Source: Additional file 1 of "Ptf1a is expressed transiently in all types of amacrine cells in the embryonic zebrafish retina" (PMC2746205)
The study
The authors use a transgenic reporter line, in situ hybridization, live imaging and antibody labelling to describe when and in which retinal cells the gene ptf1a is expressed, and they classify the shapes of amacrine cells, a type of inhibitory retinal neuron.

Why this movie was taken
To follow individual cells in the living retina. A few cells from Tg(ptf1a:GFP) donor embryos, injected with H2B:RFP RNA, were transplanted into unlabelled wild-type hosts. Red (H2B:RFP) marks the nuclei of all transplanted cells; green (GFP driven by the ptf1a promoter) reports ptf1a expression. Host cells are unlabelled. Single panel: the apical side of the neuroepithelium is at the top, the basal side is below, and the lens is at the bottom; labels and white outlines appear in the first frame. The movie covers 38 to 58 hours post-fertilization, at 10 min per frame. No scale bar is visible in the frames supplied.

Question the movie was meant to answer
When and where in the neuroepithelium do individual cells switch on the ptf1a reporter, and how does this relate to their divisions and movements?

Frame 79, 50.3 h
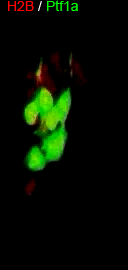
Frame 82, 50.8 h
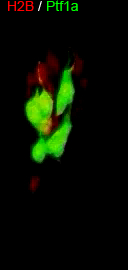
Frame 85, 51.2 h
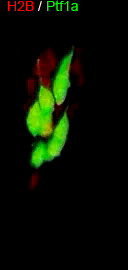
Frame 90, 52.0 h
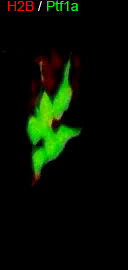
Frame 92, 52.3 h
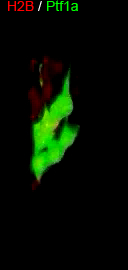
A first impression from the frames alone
A ptf1a-expressing cell body reverses apically along a retained process, then sinks again. Seen: a cell still joined to the column body at 50.3-50.4 h is parted from it by 50.8 h. It stretches apically with its base lagging at 51.1 h, has a rounded base and tapered apical end at 51.2 h, and is lower again by 51.7-52.0 h. Deeper cells do not rise equally. Known from the earlier notes: horizontal-cell precursors return apically after detaching, whereas this cell keeps its process. Inference: an attached neuron may shuttle before choosing a layer. Alternatively, it may recoil when a basal contact with the column cell is released just before the run. The recoil idea is not in the notes and predicts that parting comes first.

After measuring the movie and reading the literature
Young retinal neuron may bob outward, then sink
In one movie, the body of a young fish retinal nerve cell, or of two overlapping cells, slid about 4–5 micrometres back toward the outer surface in roughly 20–30 minutes and then sank again, which fits the irregular movement already measured in such cells.

Whether this was one cell could not be settled, and the test I could run leans against it. The green body that rises is larger and holds more red than the single right-hand cell seen before, with two red peaks; it lies between one cell and two, nearer two. Only the original stack could separate the cells by depth.

What is seen is still a reversal. Newborn amacrine and horizontal cells leave the apical surface as thin bipolar cells and sink. Here the apical end of the right-hand body rises from y=89 to y=57 between frames 81 and 85, then drops. The upper nucleus goes from 103 to 82 by frame 83 and back to 95 by frame 88. Against three references its net rise is 4.3 to 5.4 µm, and at frame 88 only 0.5 to 1.9 µm is left. Neighbours shift by up to 5 pixels in the main step, so the tissue contributes, but not all of it.

The movie holds two main excursions on this side, frames 69-74 and 81-85, and none comparable on the left side. During the first, two cells are sliding past each other. The dim upper nucleus in the second matches the dim right-hand nucleus just before and not the bright central one, which favours a real move by that cell with some overlap.

The tether is supported but not continuous in the data: soma and strand look separate in the movie at frames 78-81, while the paper's 680-min panel shows a faint joined strand. Parting from the column and the largest rise share one 10-minute interval, so 'parting comes first' is not shown. The column moves apically in that step, not basally as simple recoil predicts.

The source paper reports the apical return of horizontal-cell precursors, not this excursion, which falls between figure panels. The nearest opened work, Chow and colleagues, tracked the same cells, fitted the attached phase as drift plus diffusion, and saw amacrine cells move off after reaching the plexiform layer. Mouse photoreceptors show quick apical moves with slow return. What might be left as new is one attached cell going back 4-5 µm in 20-30 minutes, and that rests on one movie with uncertain identity. Cause is untested: crowding, motor action, recoil and layer choice were not measured. The finding is best filed as a likely example of known irregular migration.

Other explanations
(1) Two cells overlapping or exchanging in projection (about 38%). For: size, red content and two red peaks; the cells slid past each other at frames 73-78. Against: the left-hand mass also gains area (0.72-0.98 of the column before, 1.03-1.35 after), so the bright central cell could have joined it instead; the base peak may be a GFP-negative nucleus, since red continues into the gap. If only an overlap, a cell still rose; if a true exchange, the reported reversal is not real.
(2) Recoil after release of a basal contact (about 6%). For: parting and largest rise coincide. Against: order not seen; the column moves apically, not basally, at that step; the tip keeps rising to frame 85. Contact is only a projection.
(3) Tissue shift, tilt or refocus as sole cause (about 4%; a minor contributor for certain). For: shared rise of 2-5 px; tip correlates weakly with summed red (rho -0.39, p 0.03) and tip steps with basal-nucleus steps (rho 0.43, p 0.02). Against: net 4.3-5.4 µm remains.
(4) Horizontal-cell precursor returning to its layer (about 2%). Against: not sustained, and no division of this body seen in the frames viewed.
No sign of a spliced frame: the 81 to 82 difference (4.25) is matched by 72 to 73 (4.23). That step also belongs to the earlier excursion.

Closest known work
NEAREST: PMC4529032 (Chow et al. 2015, opened in parts). Ptf1a cells transplanted into wild-type zebrafish. The early bipolar phase is attached apically; its radial tracks fit diffusion plus flow; the later multipolar phase is diffusive; 29 of 29 inner amacrine cells with somas away from the plexiform layer had earlier been next to it and moved off. Same: cells, stage, non-smooth radial movement. Left as new: at most an attached cell going back 4-5 µm within 20-30 min, which the passages read do not single out (frames there 15-30 min apart; track figures not viewed).
PMC9208757 (horizontal cells, opened in parts): attached bipolar phase, then detachment, direction changes and apical return. Differs: turning is described after detachment.
PMC8356022 (mouse photoreceptors, opened in parts): rapid apical nuclear moves with slow basal drift; about 3% of nuclei (11 of 394) made more than one full oscillation. Differs: cell type and species.
PMC5767219 (review, opened in parts): the same phases.
PMC7538155 and PMC2791877: seen only as search results, progenitor nuclear movement.

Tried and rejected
Single-cell test by size and red content: came out nearer two cells, so the one-cell claim was narrowed. Watershed splitting at frames 77-89: erratic segments, discarded. Order of parting and rise: cannot be resolved at 10 min. Depth separation: cannot be run, no z-stack. Red/green ratio as identity tag: suggestive only. Frame 89 tip: counts the thick process, not used. Frames 65 and 87-90 in a check: column merged with upper cells at some thresholds, not used. Searches for zebrafish photoreceptor and ganglion-cell migration did not return the primary articles.

